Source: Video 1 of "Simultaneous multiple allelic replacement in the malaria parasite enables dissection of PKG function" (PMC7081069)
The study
The authors build a rapamycin-inducible DiCre system with several incompatible lox sites in Plasmodium falciparum, so that one treatment creates different versions of the same gene in one culture. They use it to study the cGMP-dependent protein kinase PKG in asexual blood stages.

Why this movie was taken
It compares two genotypes side by side. Mature schizonts (late-stage parasites inside human red blood cells) of the line pkg:wGFP-ckoR were enriched from a rapamycin-treated culture, held for 3 h in compound 2, a reversible PKG inhibitor, to synchronise them at a highly mature stage, then filmed after it was removed. Green (eGFP): parasites with full-length PKG fused to eGFP. Red (mCherry): parasites with a truncated PKG, lacking the cyclic nucleotide-binding and kinase domains, fused to mCherry. Grey: differential interference contrast. Single merged view. The methods give transmitted-light images every 10 s over 30 min, with fluorescence only every 2 min; no clock is printed. Scale bar 10 µm.

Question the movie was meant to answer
What happens to green and red schizonts after the inhibitor is removed, and do the two populations behave alike or differently?

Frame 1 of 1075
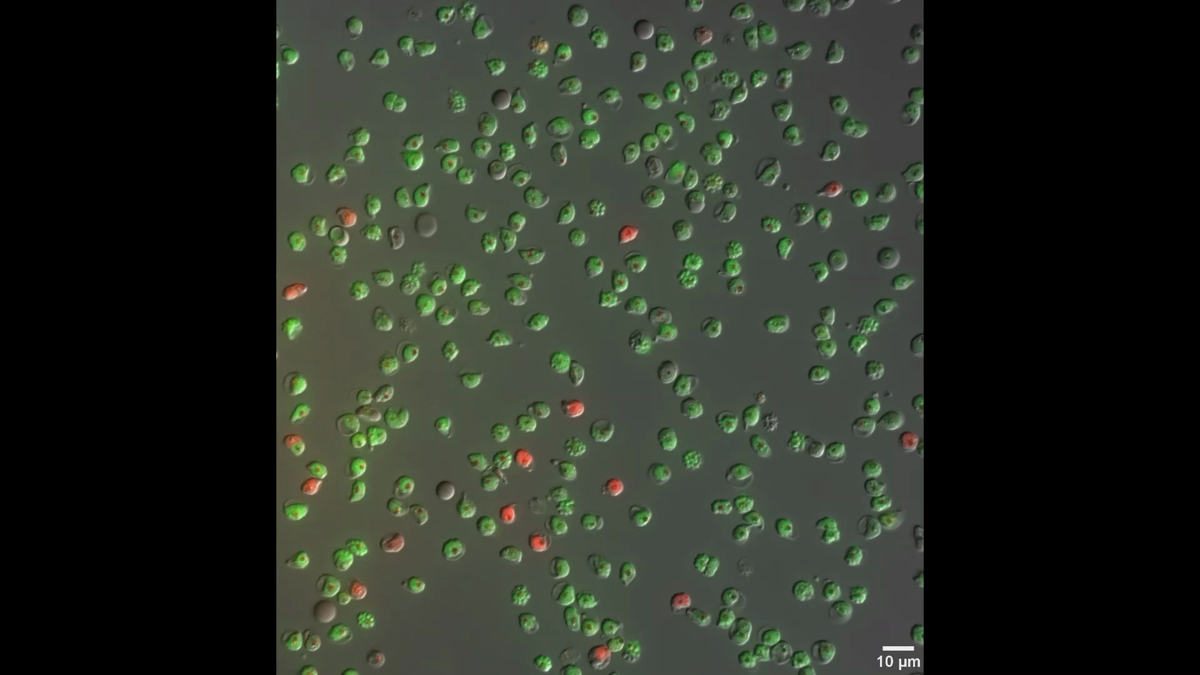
Each labelled cell is a human red blood cell carrying a *P. falciparum* schizont, whose daughter merozoites lie inside a parasitophorous vacuole, itself enclosed by the host membrane. In other work, rising cGMP activates PKG, which triggers calcium release and discharge of the protease SUB1. The vacuole membrane then breaks, followed by the red cell membrane, and merozoites escape to invade new cells. Compound 2 holds schizonts just before this sequence, so its washout should release a synchronised wave of egress, but only where PKG can work. The mCherry parasites lack the cGMP-binding and kinase domains, so they test whether egress needs PKG in neighbours sharing the same dish.

Most schizonts are still intact. eGFP parasites greatly outnumber the scattered mCherry ones, and many fill only part of their host cell, leaving a visible rim or tail of red cell. The compact spot in many eGFP parasites sits where haemozoin, the haem waste crystal, collects; its signal is probably autofluorescence, not truncated PKG. Some eGFP schizonts already look like knobbly clusters of distinct merozoites, so the population is not perfectly uniform, and a few may have begun egress. The mCherry schizonts look compact and unruptured. Smooth, unlabelled discs are probably uninfected red cells.

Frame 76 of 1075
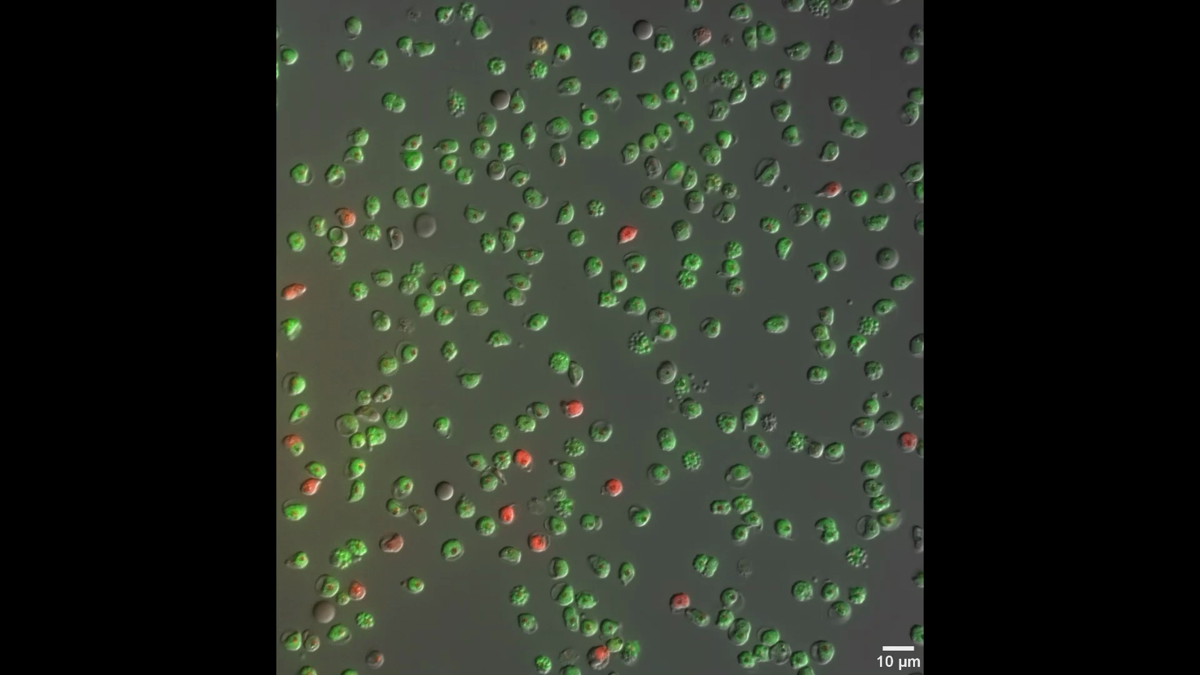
The first eGFP schizonts are now rupturing, so some parasites with full-length PKG have restarted egress after washout. The clearest one, below a pale red cell with a dark spot, goes from a smooth body to a knobbly cluster, then loses its outline and scatters several merozoites. The abrupt switch suggests that the vacuole and red cell membranes failed in quick succession, probably after PKG-driven calcium release and SUB1 discharge. Some scattered merozoites look unlabelled, probably because fluorescence is sampled less often than transmitted light, so this need not mean lost PKG.

A few other eGFP schizonts also become distinct clusters, some staying clumped. Several clusters present at the start have not dispersed; they may have opened before filming and stuck together, rather than being mid-egress.

The mCherry schizonts remain compact and intact. With so few of them and so few ruptures overall, that does not yet separate the genotypes.

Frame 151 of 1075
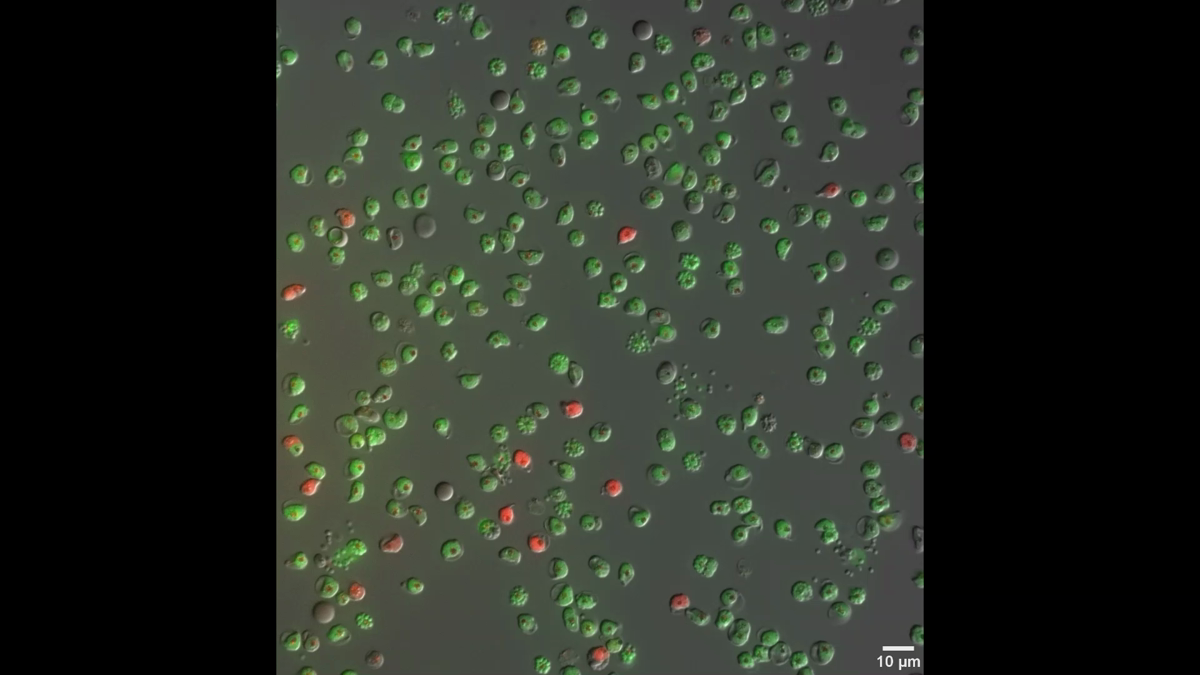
More eGFP schizonts are completing egress, so the release is a staggered series of single-cell decisions. At least four have opened: one at the left edge, two knobbly clusters near the lower left and lower right, and one directly beside an mCherry schizont. Each throws merozoites a few cell widths outward, consistent with sudden failure of the red cell membrane.

Two of these were already clusters in the previous frame, which revises my earlier suggestion: at least some clusters are mid-egress, not simply old, stuck ones. They are probably schizonts whose vacuole membrane has broken while the red cell membrane still holds. Several other eGFP cells have just entered this state, with merozoites arranged like petals around the haemozoin, while some older clusters still persist.

The mCherry schizonts remain compact, even the one touching a burst neighbour, so a neighbour's rupture does not trigger theirs. Most eGFP schizonts are also still intact, so the difference is suggestive only.

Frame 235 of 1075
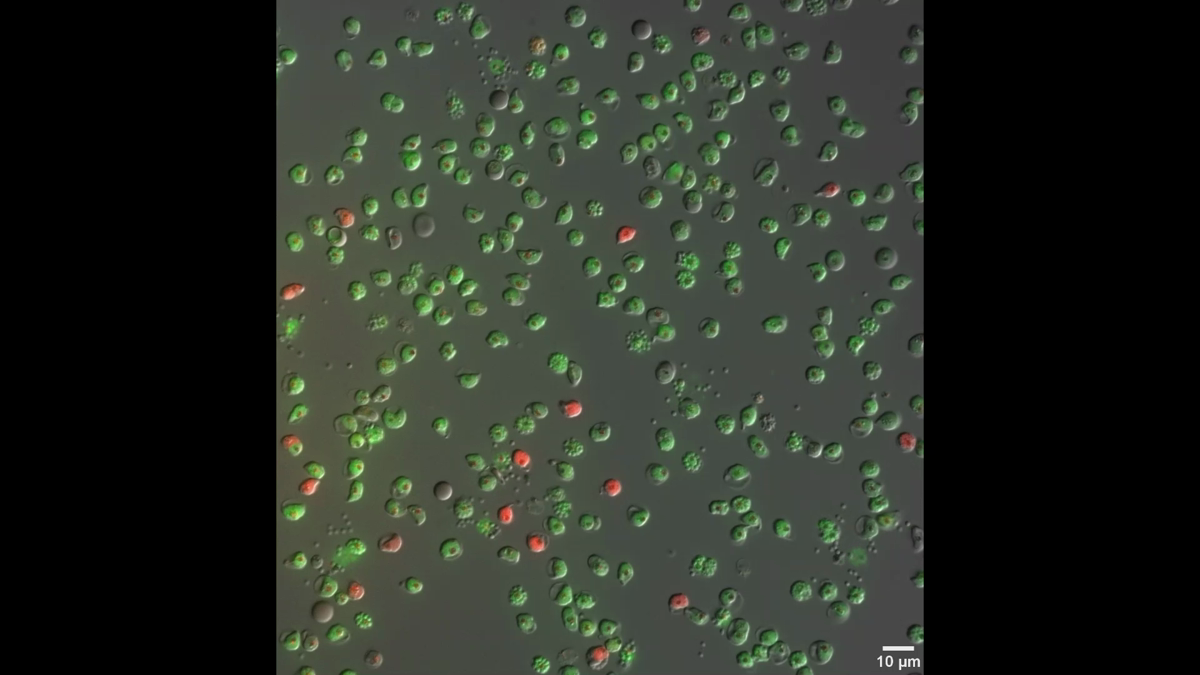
The eGFP schizonts keep entering egress one by one, and the two membrane steps can now be told apart in individual cells. One beside an mCherry schizont began as merozoites arranged like petals, then lost its outline and spilled them. A clustered schizont near the top did the same, scattering a halo of merozoites. First steps are more common: two rounded schizonts on the left turned abruptly into knobbly clusters, and at the lower right two touching pairs, and another schizont below them, became distinctly knobbly and mostly stayed together. The merozoites strewn near one of those pairs came from the neighbour that had already burst. This supports a pause between the two steps: the vacuole membrane has probably gone, while the red cell membrane, weakened from within by parasite proteases in other work, still holds.

The soft eGFP haze at earlier burst sites may be less frequent fluorescence sampling or defocus, so it does not prove PKG leakage.

The mCherry schizonts all remain compact, including a second with a burst neighbour. The contrast is growing, but most eGFP schizonts have not ruptured either.

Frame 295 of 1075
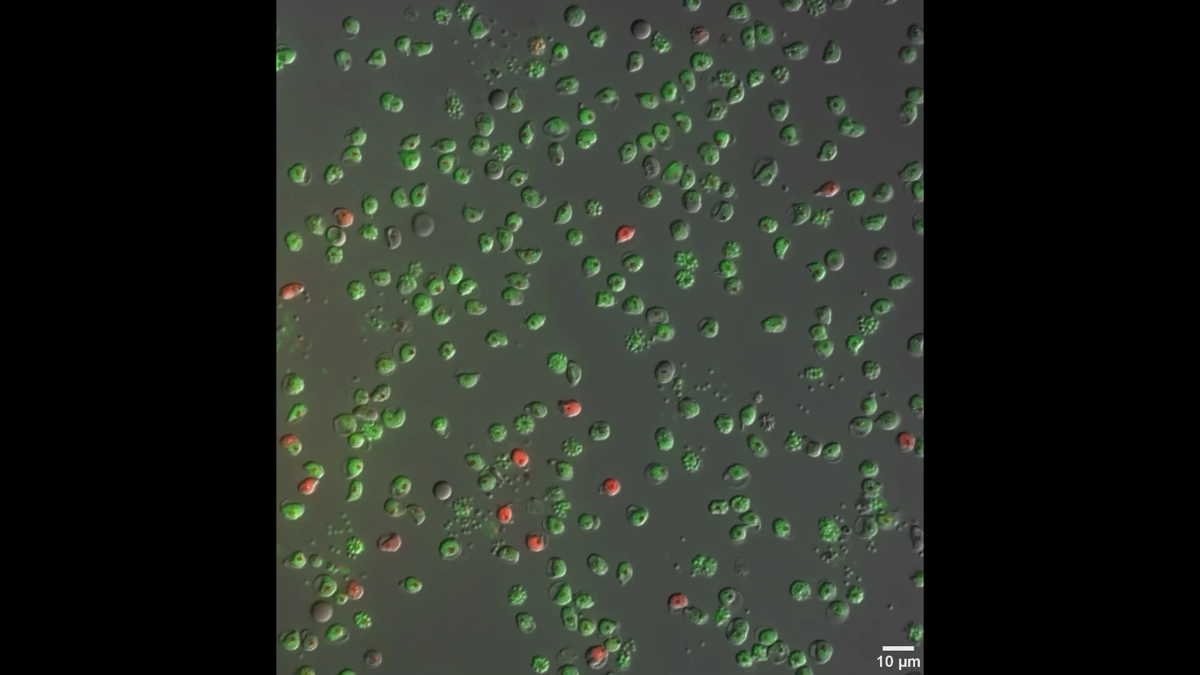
The eGFP schizonts continue to complete egress one at a time, and the pause before red cell rupture clearly differs between cells. A clustered schizont near an mCherry cell at the lower left held together at first, then broadened and shed its merozoites over a wide patch, and another cluster on the left side also came apart. By contrast, a smooth schizont right of centre went from compact to an open, scattering cluster within this interval, so its two membranes probably failed close together. Many other eGFP clusters stay clumped.

The eGFP haze at earlier burst sites vanished abruptly, leaving separate merozoites. That favours an outdated fluorescence image, taken before rupture, over slow PKG leakage.

The mCherry schizonts all remain compact, including the one beside this spreading patch. Neighbouring egress and any factors it releases are therefore not enough to open them, as expected if each parasite needs its own working PKG, although many eGFP schizonts are also still waiting.

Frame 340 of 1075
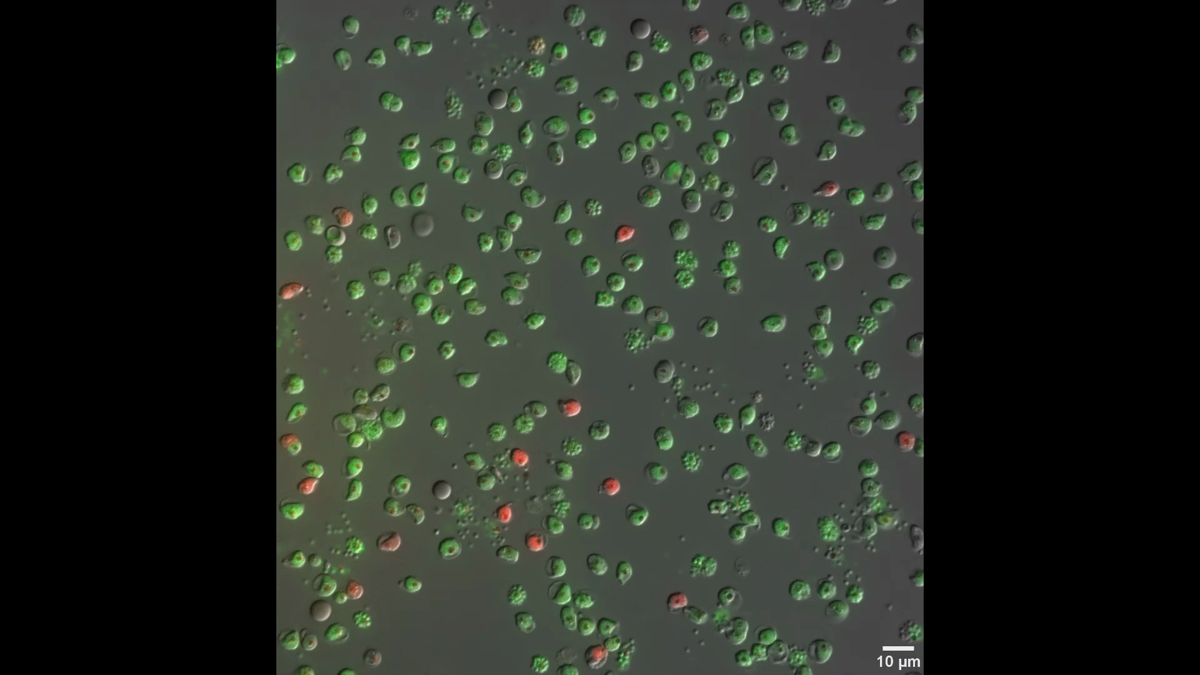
At least four eGFP schizonts open in this interval, and they show how abrupt the final step is. A cluster right of centre held together at first, then threw its merozoites outward almost at once, as did a cluster among the intact schizonts at the lower right. Most dispersal came at the moment of opening and little followed, so a sudden membrane failure, rather than merozoites swimming away, probably drives it. In other work, the red cell membrane releases stored tension by curling back. Between these two, a schizont in a small group went from rounded to a knobbly cluster, then began shedding merozoites, passing through both membrane steps in one interval. A schizont at the bottom edge did the same within a few frames. Another at the lower right edge has loosened into a cluster. Many older clusters remain clumped, so the pause before red cell rupture is still very variable.

The clearly mCherry schizonts all stay compact, strengthening the case that truncated PKG cannot restart egress. One knobbly cell near the top with mixed signal is unchanged and cannot be assigned to either genotype. Many eGFP schizonts are also still waiting.

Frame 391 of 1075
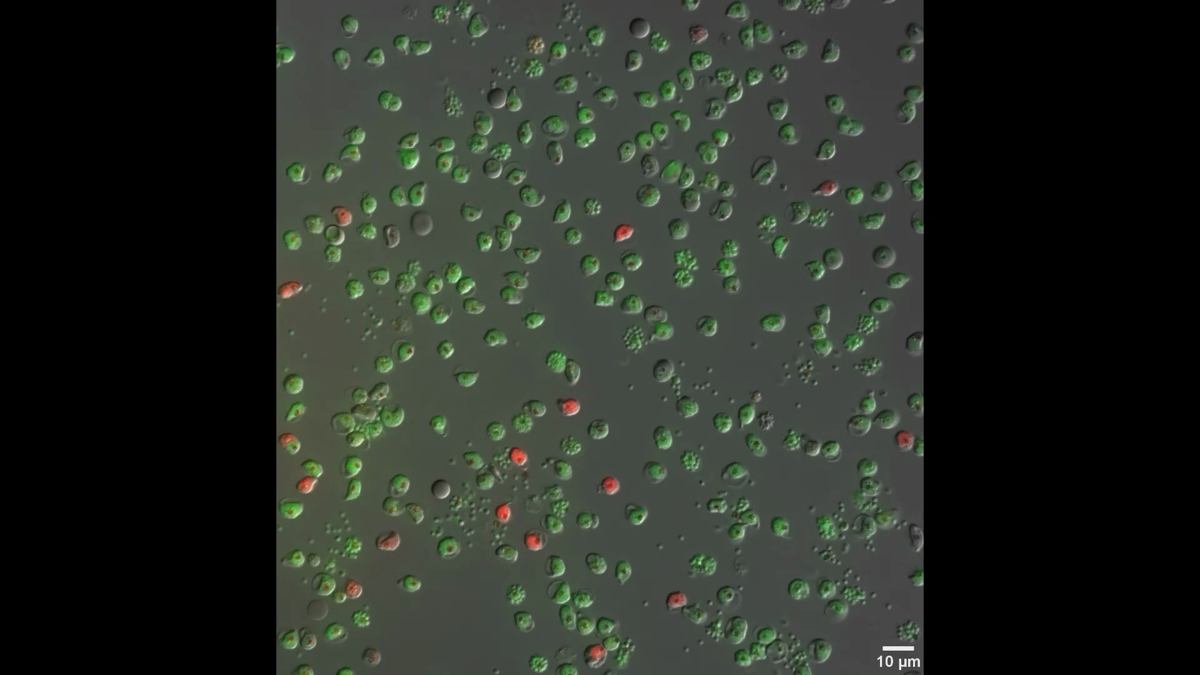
The eGFP schizonts keep finishing egress independently, and their released merozoites can now be seen to keep full-length PKG. A rounded schizont at the top edge burst and scattered its merozoites, while a cluster near the lower right edge spread into a loose patch. Right of centre, a schizont changed from rounded to an open cluster, and another near the right edge loosened, probably after vacuole membrane failure.

At the earlier burst beside two mCherry schizonts, the haze was replaced abruptly by separate eGFP-bearing merozoites as the fluorescence refreshed. This confirms that "unlabelled" merozoites reflected outdated fluorescence, and PKG fusion protein leaves inside the daughter cells.

At the lower left, a smooth, apparently uninfected red cell abruptly became a pale ghost, so it probably lysed and lost haemoglobin; the cause is unclear, and this is not egress.

The clearly mCherry schizonts remain compact and intact, although many eGFP schizonts are still waiting too.

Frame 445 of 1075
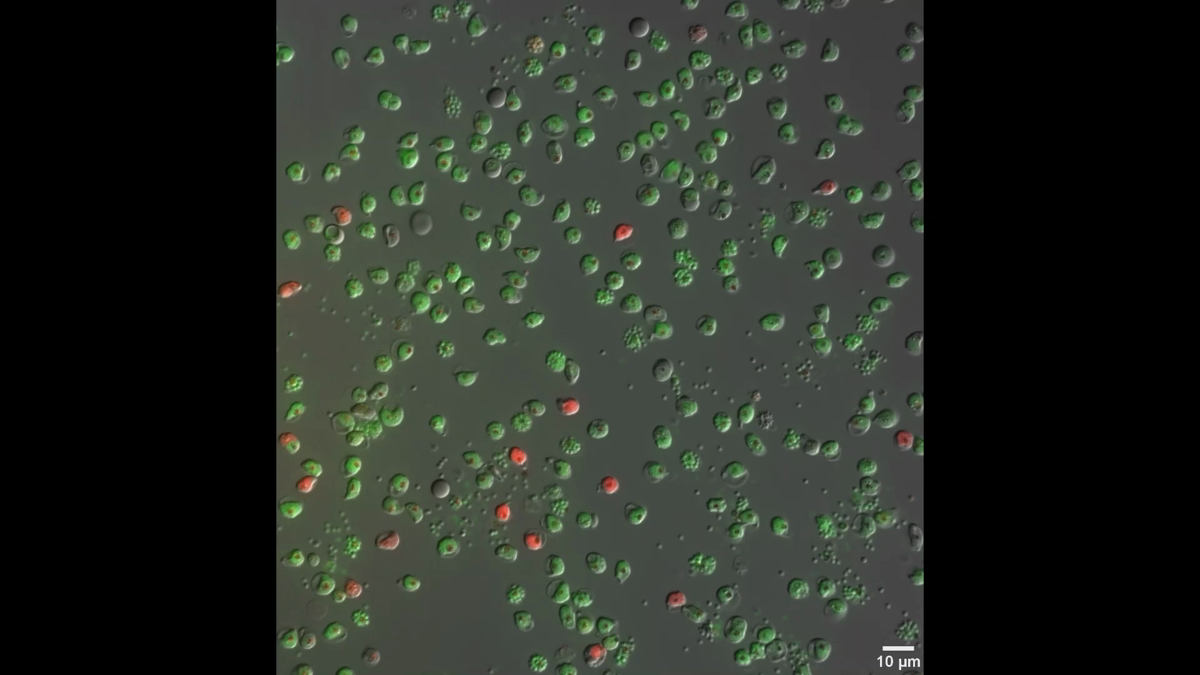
The system is now showing mainly the first membrane step: several more eGFP schizonts have switched from smooth bodies to clusters of distinct merozoites, probably as the vacuole membrane breaks and lets the daughters spread within the red cell. The one left of centre turned into petals around its haemozoin early in the interval and has held that shape since, while another at the left edge rounded its merozoites out only at the very end. A third, left of the large central cluster, went from angular to knobbly. The switch is quick and the wait afterwards long, so red cell rupture is probably timed separately, perhaps by how fast proteases weaken the host cytoskeleton.

Some waiting cells do finish: two clusters on the right loosened and began shedding merozoites, and one near the bottom right lost its compact form.

The clearly mCherry schizonts show neither step, suggesting that truncated PKG blocks egress before vacuole rupture, rather than only at red cell opening.

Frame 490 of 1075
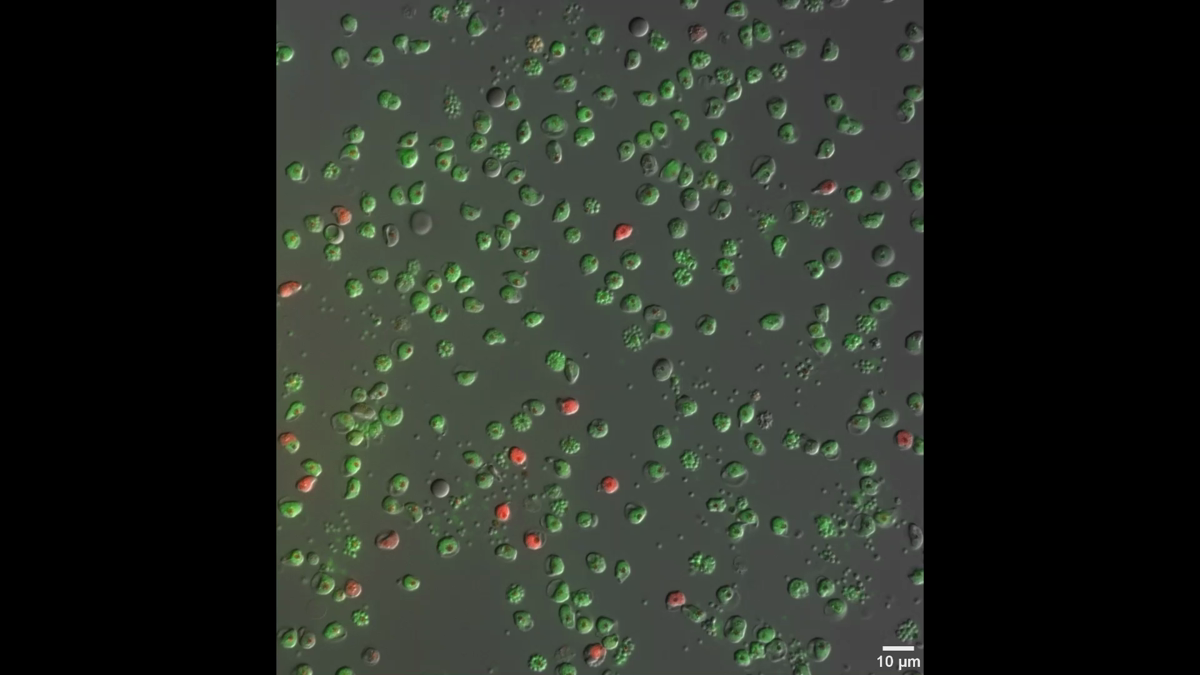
The eGFP population is mostly between steps, with only a few schizonts advancing and no clear new opening of a host cell. At the upper left, a rounded schizont became a petal-like cluster within the first third of the interval. It then held that form, probably because its vacuole membrane broke while the red cell membrane still confined the merozoites. A cluster at the left edge loosened, suggesting it is progressing toward release.

Right of centre, a group of merozoites that had already begun to scatter split early in the interval: one clump moved away and left a smaller remnant, which then changed little. That fits slow, passive separation of merozoites still sticking to one another, after their host membrane had opened. Nearby clusters did not follow, so each cell probably times release by its own protease activity. Many older clusters, and many smooth schizonts, are unchanged.

The clearly mCherry schizonts still show neither clustering nor release, including those surrounded by free merozoites. Their persistence strengthens the link between full-length PKG and egress, although the waiting eGFP cells show that a lack of rupture in any single cell is not diagnostic.

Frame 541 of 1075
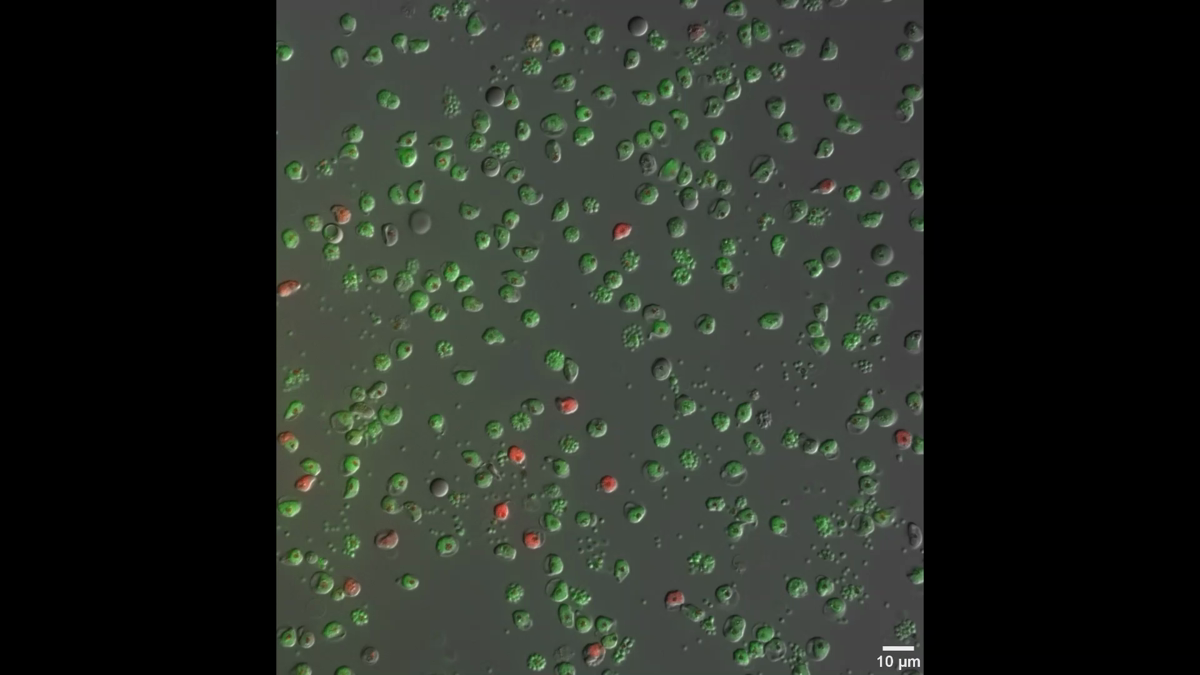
Red cell opening has picked up among the eGFP schizonts, with at least four completing egress in this interval. The upper-left cell that had just become petal-like has now shed its merozoites. Its short wait contrasts with older clusters that remain clumped, so the pause between the two membrane steps still varies widely. A cluster left of centre stayed compact until mid-interval, then loosened and scattered quickly, and one near the top spilled beside a dim mCherry cell. In the lower middle, a rounded schizont went straight to scattered merozoites, so its vacuole and host membranes probably failed close together. The left-edge cluster that had been loosening spread further, supporting the earlier reading that it was progressing toward release.

Other cells are only starting: a rounded schizont near the centre became petal-like, probably through vacuole membrane rupture.

The clearly mCherry schizonts still show neither step, as expected if truncated PKG cannot start the cascade. Many smooth eGFP schizonts are also still waiting, so the difference lies between populations rather than in any one cell.

